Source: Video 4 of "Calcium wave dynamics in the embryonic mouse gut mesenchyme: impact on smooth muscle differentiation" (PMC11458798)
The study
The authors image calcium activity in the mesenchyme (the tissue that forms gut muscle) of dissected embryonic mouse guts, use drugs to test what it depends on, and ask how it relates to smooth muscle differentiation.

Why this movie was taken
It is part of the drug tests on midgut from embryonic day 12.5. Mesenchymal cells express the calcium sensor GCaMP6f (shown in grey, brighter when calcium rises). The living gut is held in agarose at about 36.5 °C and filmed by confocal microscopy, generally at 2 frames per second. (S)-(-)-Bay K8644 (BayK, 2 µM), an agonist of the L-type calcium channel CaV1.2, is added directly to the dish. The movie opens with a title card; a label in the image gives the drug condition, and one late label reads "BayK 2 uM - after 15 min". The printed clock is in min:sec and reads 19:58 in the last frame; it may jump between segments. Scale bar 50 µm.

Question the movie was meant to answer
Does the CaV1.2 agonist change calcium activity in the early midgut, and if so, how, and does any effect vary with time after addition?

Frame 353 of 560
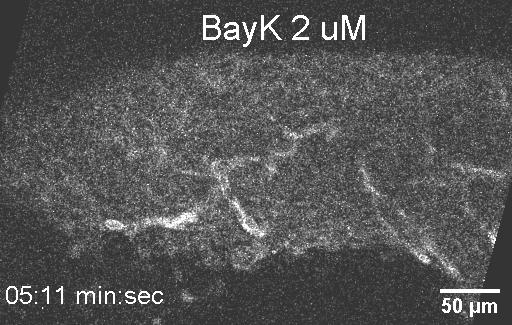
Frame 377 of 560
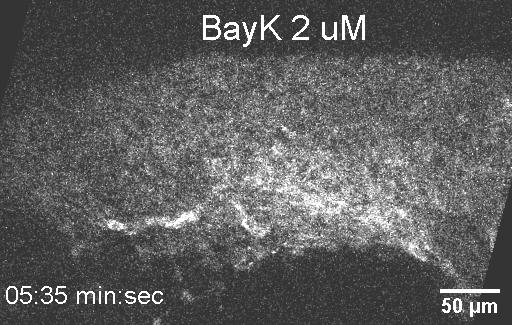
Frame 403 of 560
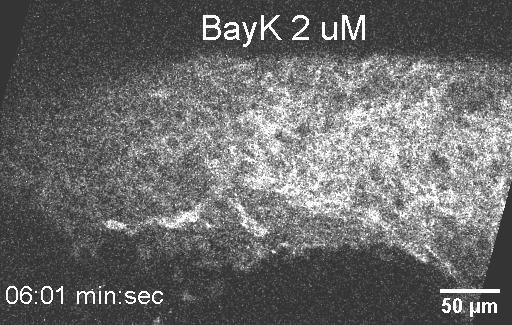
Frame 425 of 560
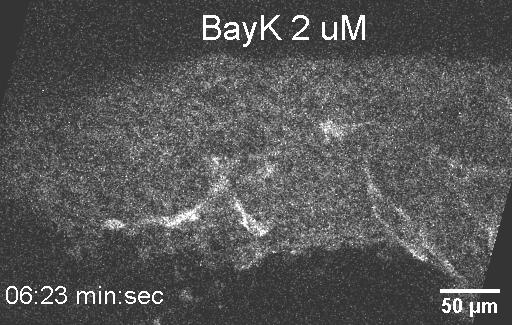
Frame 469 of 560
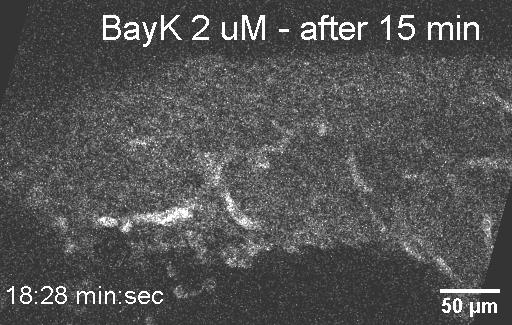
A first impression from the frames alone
Rest time does not predict event length, so incomplete recovery alone does not explain the brief late events. If late events were brief only because cells had too little time to recover channels or stores, short rests should give short events and long rests long ones. The recording contradicts this. The fifth BayK event started only about 24 s after the previous onset, after about 11 s near rest, yet held for about 21 s. The last event at 19:46 came about 34 s after the previous onset, with calcium visibly at rest from 19:28 to about 19:44, and lasted only about 4 s. The tissue therefore probably changed state between 06:38 and 18:00 (inference), for example through slow inactivation, calcium-activated or newly recruited potassium current, or loss of agonist. This weakens the earlier suggestion that crowding of events shortens them.

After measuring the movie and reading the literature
Rest length alone does not set calcium-wave duration
In one embryonic mouse gut treated with a calcium-channel opener, two waves after the same 20-second rest lasted 5 and 22 seconds, so rest alone did not set wave length, although waves before the drug took full hold tended to be longer after longer rests.

The tests that would decide this, pacing at fixed intervals and repeating matched rests in several BayK guts, cannot be done here. All that follows is one gut with 13 usable intervals, and no other movie opened contains BayK (0 of 4).

Does a calcium wave in the early gut last as long as the tissue has rested? The reader said no, and concluded that the late brief waves are not simply waves that came too soon. The cited events are real. The wave at frame 354, after 19.6 s of rest, lasted 21.5 s; the wave at frame 547, after 27.7 s, lasted 3.7 s. The difference in rest is modest, and '11 s near rest' depends on threshold (I get 16 s).

A cleaner test is equal rest. Frames 330 and 354 had about 20 s each and lasted 4.8 and 21.5 s; 354 was longer in 39 of 39 tiles with locally matched rest, none of them in the left region, and at every threshold tried. Imposed clipping did not create the plateau. But drug may still have been arriving between them, so this shows that rest was not decisive, not why.

The late comparison is weaker. Frames 254 and 547 also match in rest; the late wave was briefer in 50 of 71 tiles, equal in 17 and longer in 4, with no difference on the left. It is one pair, about 1 s, across a focus jump at frame 441.

Two findings go against the reader. First, rest does matter at baseline: two control waves, the first two BayK-labelled waves and frame 330 follow one line, and Video 1 at E12.5 shows the same tendency in four intervals, though its E14.5+2 segment does not. Four of five late waves lie only 0.4-1.9 s below that line, so short rest may explain much of their brevity compared with control. What it does not explain is the appearance and loss of 20 s plateaus. Second, the late state is not uniform: frame 513, after the shortest rest, lasted 8.4 s in the upper tissue and outlasted frame 547 by at least 2 s in 39 of 72 tiles.

A slow incomplete recovery, needing minutes, is not excluded. No channel, potassium current, store or drug level was measured.

The paper already reports long-then-brief waves in four guts, without relating duration to rest; since frequency is highest when duration is lowest, its data do not separate the two. Restitution with memory is known in heart. Observation confirmed; interpretation partly supported; a small new case of a known kind.

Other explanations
1. One common rest-duration curve in all phases. For: 5 of 13 intervals fit one line, and 4 of 5 late events lie only 0.4-1.9 s below it, so relative to CONTROL short rest may explain much late brevity. Against: f330/f354 in 39 of 39 tiles, and f513. About 10% as the whole account.
2. Incomplete recovery with slow memory: recovery takes minutes, so 28 s of quiet is not full rest. Not excluded; overlaps with the reader's own 'slow inactivation'. About 35% as a contributor.
3. Drug wash-in: early BayK is not stationary, f218 and f254 look like control and plateaus come later. Also explains f330 versus f354 as drug arriving, which would leave rest dependence intact at fixed drug level. About 70% as contributor to early scatter.
4. Wave site or route: f330 was preceded by a local patch at right (f324-333), and f297/f513 prolongation is local. About 40% as contributor.
5. Focus jump at f440/441 lowering late amplitude or sampling other cells: about 15%; it separates both sides of the f254/f547 pair.
6. Conduction blur, merged waves or saturation: onset spread <=2.2 s except f154; clipping test negative. Under 5% for the plateaus, not fully excluded for f513.

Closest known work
Nearest: PMC11458798 (source, opened): same experiment, same early-long and late-brief result in 4 guts. Left as new: only the comparison of duration at matched rest, in one gut.
PMC13725593 (opened at passages): rabbit heart; action-potential duration follows the preceding diastolic interval and also earlier history. Same logic of restitution plus memory; other tissue, electrical signal, no BayK.
PMC3732764 (opened at passages): BayK in hippocampal neurons gives plateau potentials on one hand, stronger after-hyperpolarization and reduced activity on the other. Opposed outputs, but neurons and no early/late rest analysis.
PMC12373395 (opened at passages): chick gut organoid, nifedipine stops calcium transients; no BayK or refractory match.
PMC5319669 (opened): chick gut motility; no match for refractory or Bay.
PMC10492848 (not opened, abstract opening): ERG potassium current in lymphatic muscle; a lead only.
Searches 16-18, 23-26, 32, 35 found no rest-duration analysis of BayK in embryonic gut.

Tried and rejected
Restitution within early or late BayK (rho near 0 or negative in mid ROI, tiny n). Saturation as cause of plateaus (clipping test). Conduction blur (small onset spread). Duplicate frames (none). Other movies as BayK replicates (none contain BayK). Control waves in Videos 3, 5, 6 (about 2-4 each, some at condition changes): too few. E14.5+2 in Video 1: inconsistent rho. Automatic left/right events at f169, f171 and f262 rejected as drift or baseline effects.

